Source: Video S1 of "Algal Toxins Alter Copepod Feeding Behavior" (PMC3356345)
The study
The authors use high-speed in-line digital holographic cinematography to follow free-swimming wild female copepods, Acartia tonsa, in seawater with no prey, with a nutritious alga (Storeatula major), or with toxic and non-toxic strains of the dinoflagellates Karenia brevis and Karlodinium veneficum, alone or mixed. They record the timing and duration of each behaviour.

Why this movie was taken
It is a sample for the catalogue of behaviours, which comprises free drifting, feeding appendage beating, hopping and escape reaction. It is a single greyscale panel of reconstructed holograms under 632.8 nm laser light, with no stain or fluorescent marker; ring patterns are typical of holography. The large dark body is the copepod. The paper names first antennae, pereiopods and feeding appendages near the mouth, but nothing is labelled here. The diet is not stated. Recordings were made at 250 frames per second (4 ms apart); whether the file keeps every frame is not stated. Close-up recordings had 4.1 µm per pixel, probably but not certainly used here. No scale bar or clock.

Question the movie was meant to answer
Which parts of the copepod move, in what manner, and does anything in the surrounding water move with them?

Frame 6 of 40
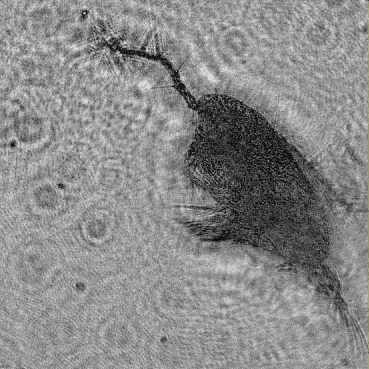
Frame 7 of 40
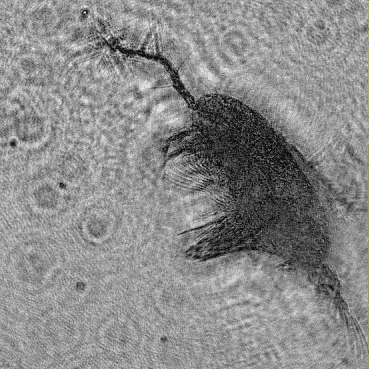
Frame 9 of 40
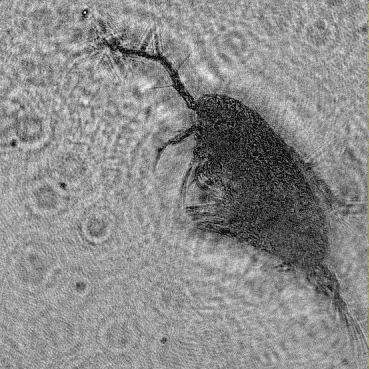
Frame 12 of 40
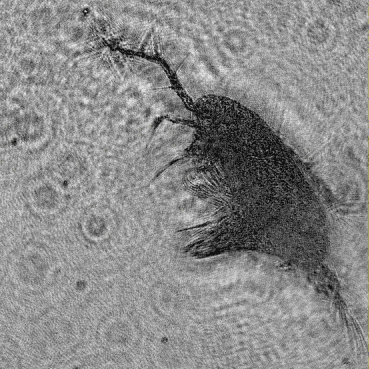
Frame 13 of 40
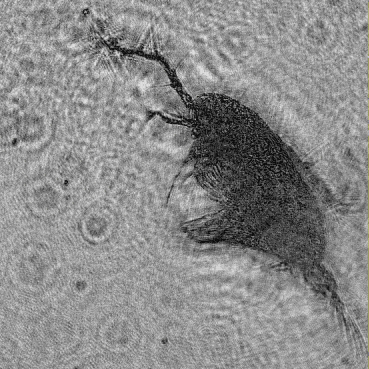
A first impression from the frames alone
The presumed second antenna starts the bout late or weakly and reaches further headward over later strokes. The mean period is about 4.5 frames, so frames nine apart sample nearly the same phase. The rear bundle looks alike in frames 8, 17 and 26, tailward of the fan. The antenna does not: it is bent with a tailward tip in 8, but raised headward in 17 and 26. In 9 the fan is folded and the shaft arched, as in 18 and 27, yet the antenna slopes ventrally with its tip tailward instead of pointing its tip headward. The notes describe a fixed order for all five strokes, so a start-up transient in one limb pair is not covered. It could explain why trunk surges and the near particle's approach are weak in the first cycle: inference is that this limb supplies much of the thrust and current, while the fan and bundle run at near full swing from the start. Phase sampling at 4 ms is the main caveat.

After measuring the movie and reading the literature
A copepod's front feeding limb starts half-swung
In one filmed burst of five feeding strokes, a copepod's rear limb bundle swung fully from the first stroke, while the limb nearest the head stayed low at first and reached further headward in later strokes; a second movie partly repeats this.

What could not be tested comes first: no higher frame rate, no single-limb flow measurement, no side view, and only three filmed onsets. Cause and thrust are therefore open.

The copepod sits still, beats its mouthparts five times and folds them away. The first reader said that the limb just behind the first antenna is weak on the first stroke while the rear limbs are not. In this movie that holds.

Strokes are about 4.5 frames apart, or 56 Hz at 4 ms per frame, close to the paper's 60 Hz. The rear bundle serves as an internal clock: its excursion is 69, 66, 63, 65 and 66 pixels over the strokes, and frames 8, 17 and 26 match within about two pixels. At that clock time the front limb points 43 degrees tailward, then 10 headward, then 30 headward. The highest sampled angle per stroke is -37, -9, +10, +29, +30. A body-registered pixel count finds nothing headward of the limb base in stroke 1 and 136 to 188 in later strokes. That count confirms the low first stroke; it does not confirm growth afterwards, which rests on hand-read angles.

A swing missed between frames 8 and 9 would have to be about twice as fast as any change I read if it matched strokes 3 to 5; matching only stroke 2 is less implausible. A phase shift may add to the effect.

All three filmed onsets have a low first front stroke, but only two of three show the rear bundle full at once. In phase-locked S5 the front count grows from 245 to 462 over four strokes while the rear stays near 350 to 400. However, part of this is the first antenna, the trough-corrected rise stops after stroke 3, and one phase of the cycle shows no ramp. In S4 the first stroke is a stub by eye, but counts do not ramp and the rear is small too.

The claim about one limb pair is weak: a second shaft also starts low. The thrust idea is weaker. The first head surge is less than half most later ones, yet surges 2 to 4 stay level while the limb's angle rises, and body and water start from rest anyway. "Late" cannot be told from "hidden".

The passages and figures read contain no stroke-by-stroke data. Nauplius jumps have a distinct initial cycle, so a special first stroke is unsurprising. What is left is a modest detail of adult feeding that I did not find in print.

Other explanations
1. Missed by 4 ms sampling (12%). For: about 4.5 samples per stroke, and the raised pose lasts one frame in stroke 2. Against: the tip is at -43 in f8 and -45 in f9; reaching +10 and returning within 4 ms needs about 108 deg of travel against a fastest read change of 54 deg (f27-28). To reach only stroke 2's -9 needs about 70 deg, so stroke 1 v stroke 2 is less secure than stroke 1 v strokes 3-5.
2. Gradual phase shift of the limb against the bundle (20%, may coexist). For: at nearly the same bundle position f17 is tip-down, f26 tip-up. Against: no frame of stroke 1 is raised at any phase.
3. General weak first stroke of several limbs (40%, overlaps with the best explanation). For: second shaft low in main, rear count low in S4. Against: rear bundle full at once in main and S5.
4. Body roll or pitch (7%). Against: in-plane rotation only about 3-5 deg, bundle unchanged. Roll unmeasured.
5. Left/right limb or other ramus seen in stroke 1 (8%). Against: similar shaft length (62-63 px in f8-9; mostly 54-67, but 45-49 in f14, f23, f28). Not excluded.
6. Compression, splice or speckle (<2%): frame differences show no repeats or jumps.

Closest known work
Nearest, opened: PMC3480368 (passages). Nauplii of Acartia, Temora and Oithona: jumps have a distinct "initial beat cycle" and a slower return to rest; limb tips digitised. Same: the first cycle from rest differs from later ones and limbs have their own timing. Differs: larvae, jumping, A2 rests anteriorly; no multi-stroke growth in the passages read. Left as new: a low first swing of the head-most limb in adult feeding bouts, beside a rear bundle already at full swing in 2 of 3 bouts.
PMC6882890 (passages opened): adult Leptodiaptomus sicilis, sweep angle and 34 Hz near-field oscillation; steady beating, no onset in the passages read.
PMC10571817 (passages opened): Paracalanus, beat frequency and time only.
PMC3483301, PMC11567967, PMC10303694: search abstract only.
Rosenberg 1980 (Acartia clausi filming), cited in PMC6882890, could not be reached and may describe it.

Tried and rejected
Trunk phase-correlation stuck near zero shift; replaced by template and rigid registration. Head-most-angle threshold useless because the first antenna lay in the sector; its occupancy count seemed to grow over strokes 2-5, but this did not survive registration. Unregistered zone counts gave a striking S4 front ramp (155 to 667), but troughs rose equally: body drift, rejected. The S4 headward zone in a check was drawn too far forward and is uninformative. S4 after frame 28 not used: registration error jumps from 8 to 24. Registration error also grows in main (1.7 to 7) and S5 (1.4 to 13).

